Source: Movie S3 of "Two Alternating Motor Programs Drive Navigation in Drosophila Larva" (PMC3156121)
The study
The authors film freely moving larvae with fluorescent muscles during temperature changes, and measure how individual body segments move during thermotaxis.

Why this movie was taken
It is one example from the reorientation recordings, taken during cooling. A second-instar w;Mhc-GFPc110/CyO larva (GFP fused to myosin heavy chain, marking muscle; contraction raises local brightness) is on agar whose temperature cycles between 14 and 16°C with a 2 min period. A motorised stage keeps it in view, so the position in the frame is not its real displacement. Right: fluorescence image with body outline, hand-placed segment boundaries (red lines) and centreline points (blue); in the paper's scheme green marks the head and red the tail. Upper left: kymograph of fractional intensity change, head at 0, left side positive, right side negative. Lower left: kymograph of log right/left segment length ratio (positive: left side shorter). The red vertical line is the time cursor; axes span about 8 s. Images were acquired at 8 Hz. In the opening frame the cursor appears at the right end. No scale bar.

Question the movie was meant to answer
Which body segments contract, on which side and when, as a larva reorients?

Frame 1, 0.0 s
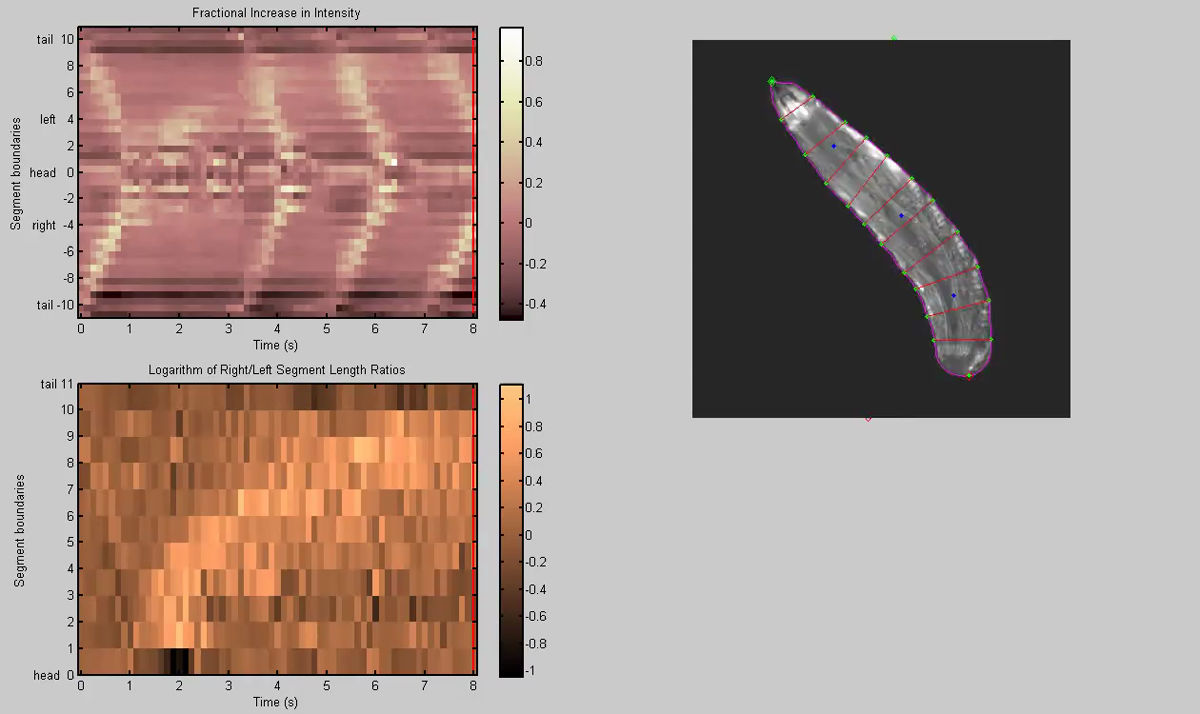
A Drosophila larva crawls and steers with a segmented body wall, in which each segment carries left and right sets of muscles, labelled here by GFP fused to myosin heavy chain. Shortening packs the labelled myosin more densely, so contraction brightens a segment locally. From other work, motor circuits in the ventral nerve cord drive crawling as a wave from tail to head, with both sides contracting together (PMC3616270); steering requires the two sides to differ. The experiment asks which segments break that symmetry as the larva reorients during cooling.

With the cursor at the end of the traces, this image probably shows the larva after its turn, crawling again. A bilateral contraction wave that began near the tail at about 7 s has passed mid-body and now lies in about segments 4–5. The anterior body is nearly straight, but the posterior segments still curve with their left side shorter, matching the raised length ratio there.

The kymographs already outline the history: one forward wave, a pause in waves from about 1 to 3.3 s during which anterior segments shorten on the left, then renewed waves on both sides. The bend shifts tailward over several seconds. Probably, the following segments bend as they advance through the turn, rather than each actively contracting on the left.

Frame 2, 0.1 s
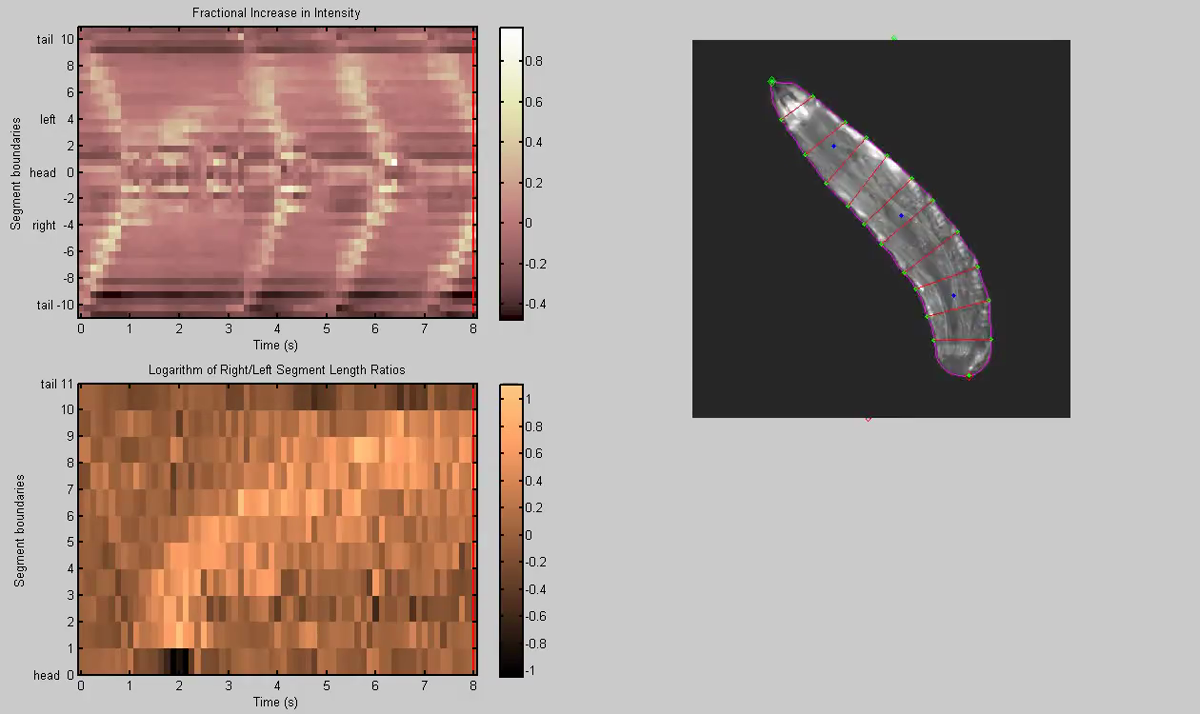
The larva shows no change: its body outline, segment boundaries, muscle brightness and the time cursor are all the same as before. This is probably the same recorded image held on screen, not a pause in crawling. In the kymograph, the two complete waves that start near 3.3 and 5.2 s each take roughly 1 s to run from tail to head, so a contraction passes from one segment to the next in about 0.1 s. A larva caught mid-wave, as this one is, should therefore have moved the contraction forward by about one segment between successive images at 8 Hz.

The interval gives no new evidence about how the left and right muscles divide the work of turning. The account of an anterior left bend that is later carried tailward still rests on the kymographs, until the cursor moves to the turn itself.

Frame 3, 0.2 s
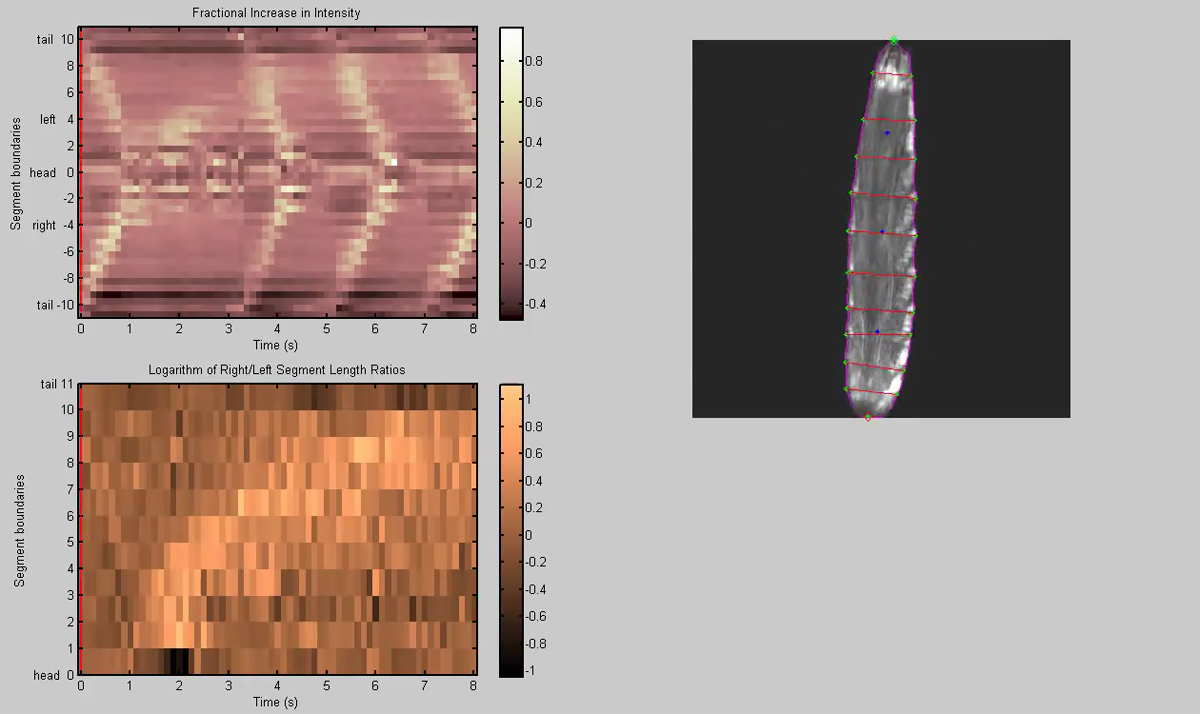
The larva is now crawling straight ahead, before the turn, with a forward contraction wave under way in its tail segments. The cursor has jumped back to 0 s, so the previous curved body was the end of the recording, and the larva did not straighten within this interval.

The posterior segments are shortened on both sides, with boundaries closer together than at mid-body, and their myosin-GFP is bright, as expected where muscle is contracting. Mid-body segments are longer and dimmer, probably still relaxed ahead of the wave. The tail is brighter on the right, but the right edge is brighter along much of the body, so a slight roll could contribute. The nearly straight body and length ratios near zero argue against a bend.

This gives the symmetric baseline for the reorientation: the motor circuits are probably driving left and right together, and the later left bend must arise after this wave has moved forward.

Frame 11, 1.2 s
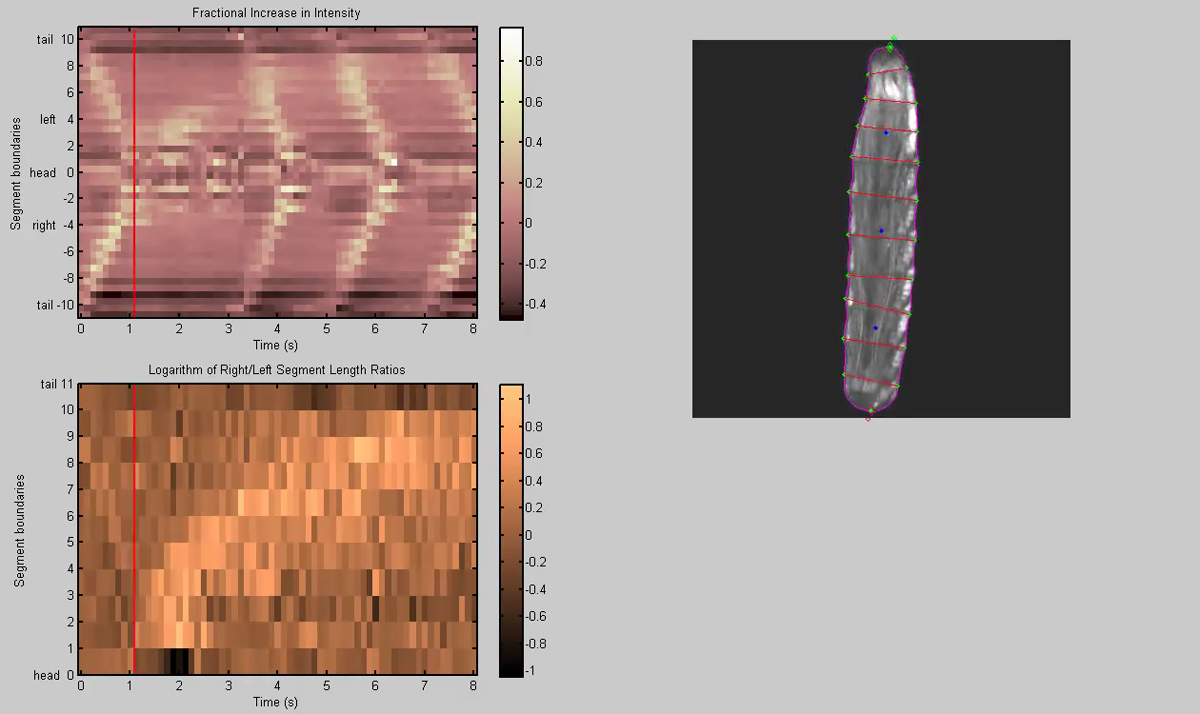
The larva completes the tail-to-head contraction wave, and its front segments are now the shortened ones. The bright myosin-GFP band leaves the tail, crosses mid-body at about 0.6 s and reaches the anterior third by 0.9 s. Behind it, posterior segments lengthen and dim as their muscles relax. The wave covers most of the body in about 0.75 s, somewhat faster than the roughly 1 s of the later waves in the kymograph.

Both sides shorten together and the body stays nearly straight, so motor circuits are probably still passing excitation forward segment by segment in left-right step. The right side brightens about one and a half to two times as strongly as the left without a matching length difference, which favours roll or viewing angle over stronger right-sided drive.

In this last image the segment just behind the head is shorter on the left, and the front boundary has reversed its tilt. This may be the start of the left bend, just as the wave ends, but one hand-marked boundary is weak evidence.

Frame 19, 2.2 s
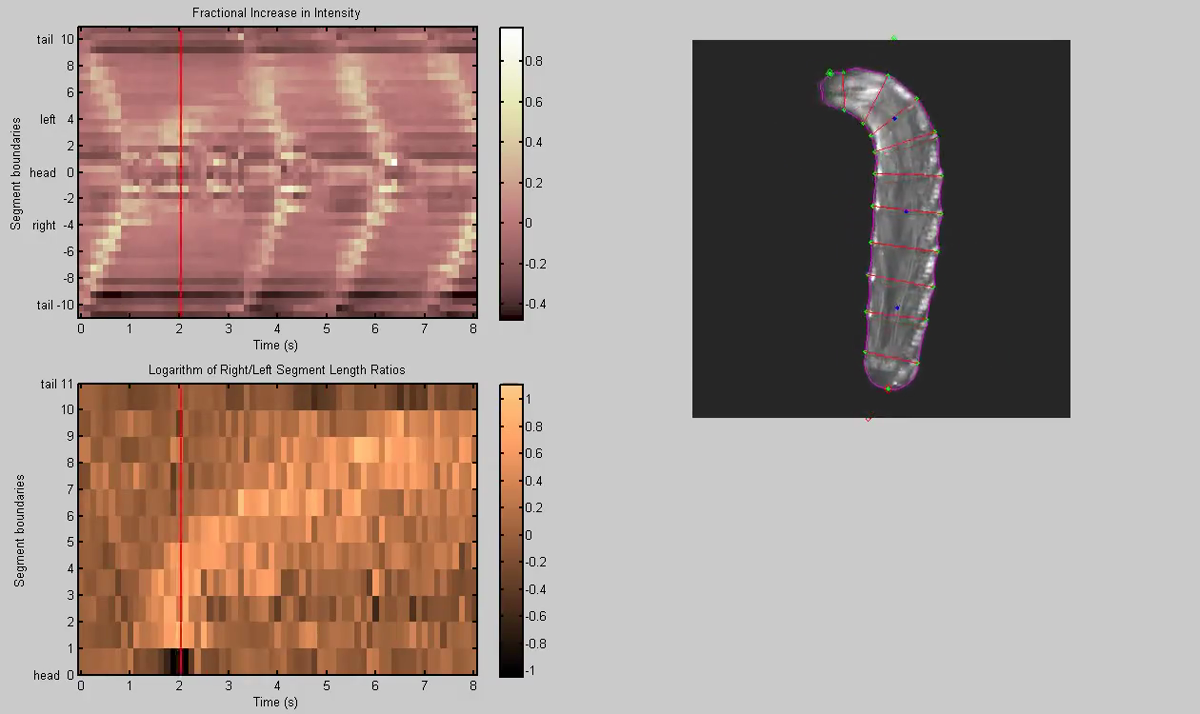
The larva has stopped sending waves and is swinging its front end to the left, with the turn made by one-sided contraction. The front tilt noted as the wave ended was its true onset: on the cursor the bend is slight at 1.3 s, clear by about 1.6 s, and by 2.05 s the head tip points almost at right angles to the straight rear body.

The left side of about segments 2–5 shortens to roughly half its relaxed length, while the right side re-extends to about the length of the resting segments behind. Myosin-GFP tells the same story: as the wave ends, the right side of segments 3–4 dims, whereas the left side of those segments never fully dims and then brightens again to its peak. Left muscles therefore probably keep contracting, then contract harder, while right ones relax. The posterior segments show no wave and may act as an anchor.

The bend spreads back from the first segments to about segment 5 while no wave is running, so my idea that segments bend only by advancing through the turn does not fit this phase; left muscles are probably recruited actively here. The opposite length ratio at the head tip probably reflects where the head point was marked.

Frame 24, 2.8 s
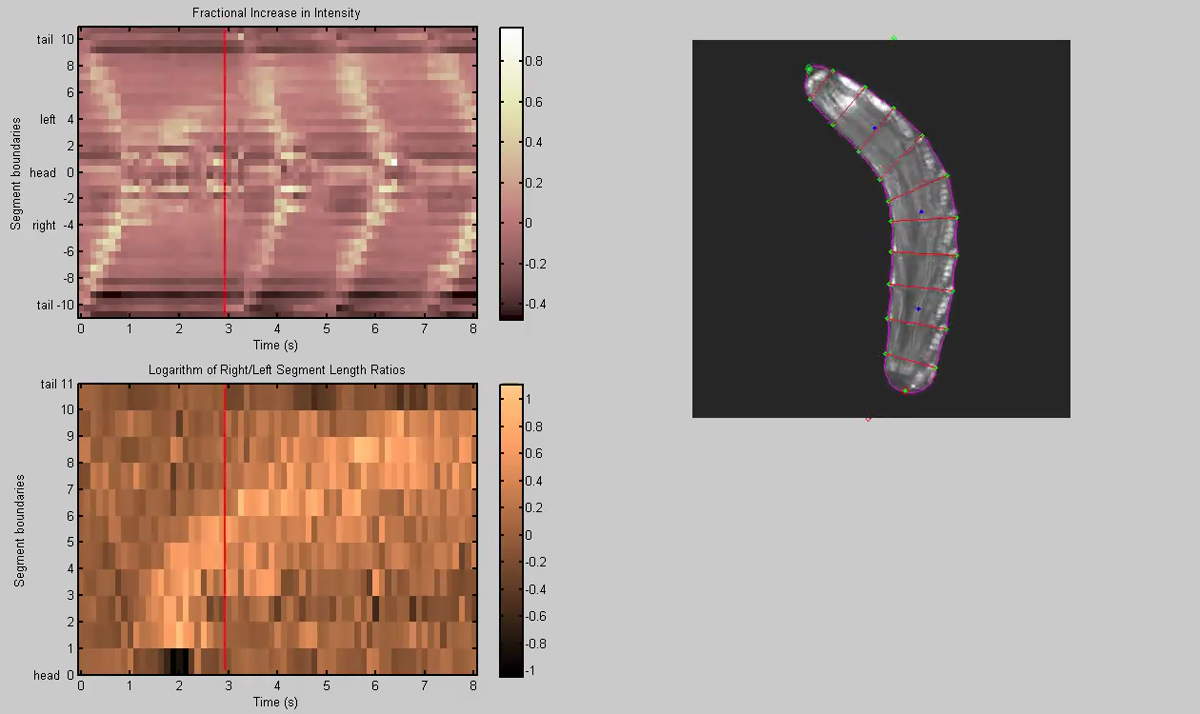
The larva turns a sharp head sweep into a broader left bend set farther back, so the head sweep is becoming a new heading. By the time cursor (about 2.05 to 2.9 s), the head tip uncurls from nearly a right angle to roughly 60° left of the rear body, fastest at the start, while the axis of the front segments changes much less, from about 70° to 60°. Segments 2–4 return to nearly equal left and right lengths, while left shortening now centres on segments 5–6, where the left side is about half as long as the right.

Left myosin-GFP brightening fades in segments 3–4, appears more weakly in segment 5 and barely reaches segment 6; by 2.9 s it has largely gone although segments 5–6 stay folded. Left contraction is probably released in front, but its recruitment behind is only weakly supported: these segments may be folded partly by elastic recoil and internal pressure as the front straightens. No crawling wave has begun, so this tailward shift cannot come from segments advancing through the turn.

The foremost segments brighten on both sides, more patchily on the right. Right muscles may be helping to straighten the front, but head movement also changes this signal.

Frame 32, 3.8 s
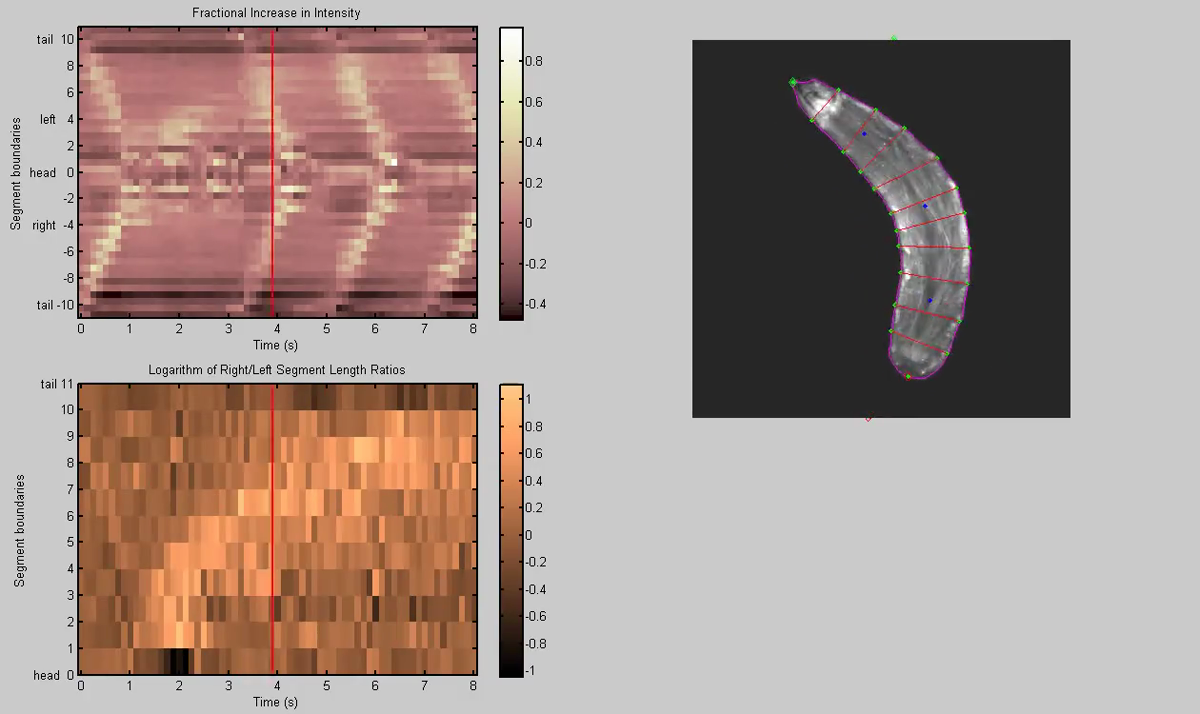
The larva ends its pause and starts crawling along the new heading, sending a two-sided contraction wave through a body that is still bent left. The wave starts in the tail at about 3.3 s, where segments shorten and the tail end is drawn forward. By 3.9 s on the cursor, the brightened myosin-GFP has reached mid-body on both sides while the tail dims. The tail brightens more on the right, as in the first wave, but inside the bend, in about segments 5–8, the left now brightens as much as the right or more, whereas the straight body brightened more on the right. The wave may therefore carry extra left drive through the bend, though folding of the inner side or a slight roll could also shift the balance.

Left shortening reaches segments 6–7 at about 3.2 s, just before the wave arrives there, and persists as it passes. The crawling circuit probably adds its drive to an existing bend; whether left muscles hold that bend or the body's path imposes it is unclear.

The head narrows to a point as the tail contracts, with bright muscle behind its tip, and stays narrow while the wave advances. In other work head and tail move in phase during crawling, apparently coupled through the body fluid (PMC6636753), which could explain this timing; head muscles could also contribute.

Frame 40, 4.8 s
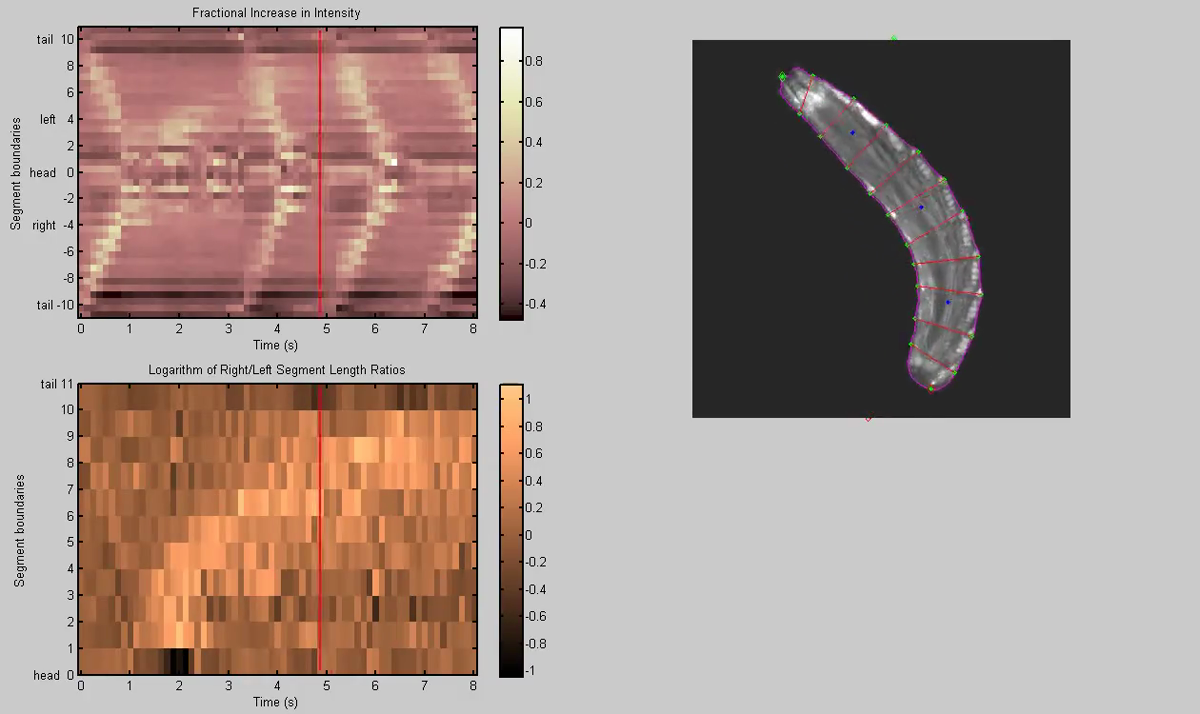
The larva finishes its first crawling stride on the new heading: the two-sided wave runs from mid-body into the front segments by about 4.2–4.4 s on the cursor, then relaxes. Myosin-GFP there is brightest as the wave arrives. By 4.9 s it has largely faded, the front segments have lengthened again and the head reaches forward. The wave took about 1 s from tail to head, and the larva is now between waves.

Left shortening leaves the front segments, so the anterior half is nearly straight, and it now centres on about segments 7–8, roughly one segment farther back than before. On the left of about segments 7–9 a weak glow outlasts the wave by up to about half a second while the right is already dark, and the left then stays slightly brighter, by roughly 10%, than when the body was straight. This could be weak left tone or simply myosin packed by folding. It is far below the roughly 40% rise of the front segments during the head sweep, so mostly passive bending as the stride carries them through the turn remains plausible but is not shown.

A bright patch lingers on the right just behind the head while the front stays straight, so it may reflect slower relaxation or a slight roll.

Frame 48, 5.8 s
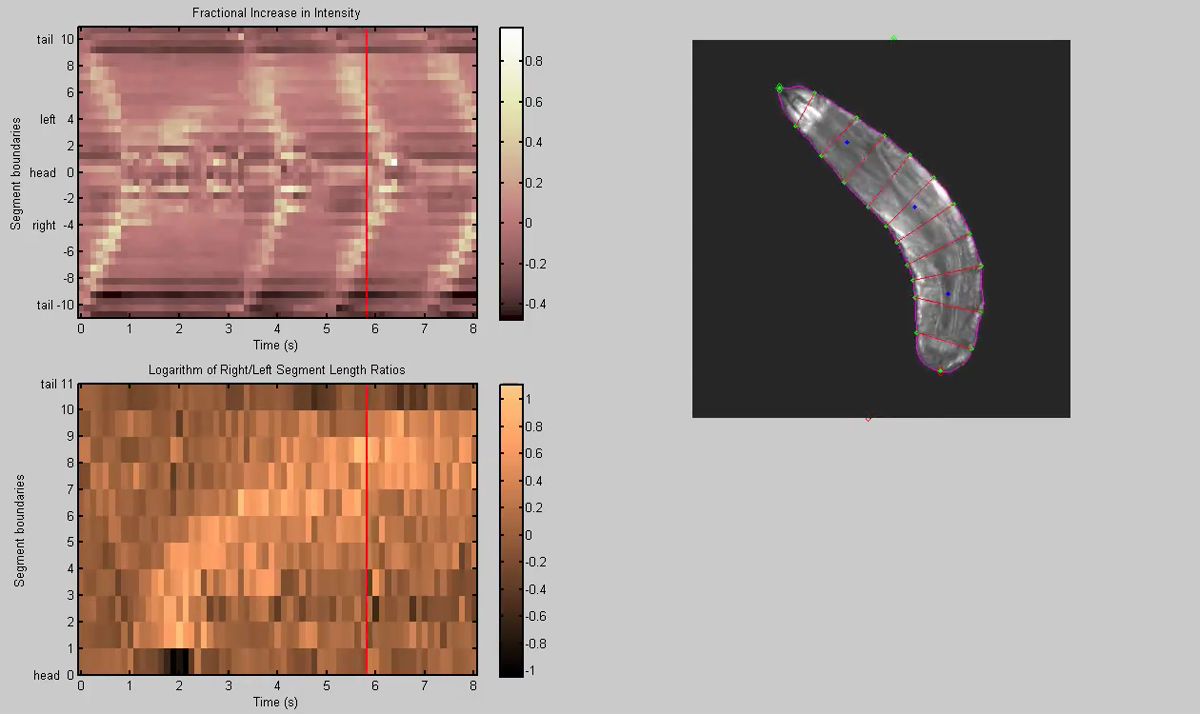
The larva starts its second stride on the new heading, again driving left and right muscles together through a body that is still bent. After a quiet gap, the tail contracts and is drawn forward at about 5.2–5.3 s on the cursor, roughly 1.9 s after the previous wave began. By 5.8 s the bright myosin-GFP band has crossed the bend to about segments 4–5, while the tail has dimmed and lengthened.

Left shortening now centres on about segments 8–9, one segment farther back again, and the anterior half stays straight. Inside the bend, left and right brighten by similar amounts as the wave passes, but in segments 8–9 the left again dims a little later than the right, by about 0.1–0.3 s. The delay is shorter than in the previous stride. Rear segments may mainly follow the front through the turn, with at most a weak separate left signal.

The right-sided patch behind the head fades by about 5.2 s without a right bend, consistent with slow relaxation. The head narrows at about 5.0 s, just before the tail contracts, with bright muscle drawn together at its base while the segment behind stays dim; probably head muscles or fluid displacement set the front for the next step.

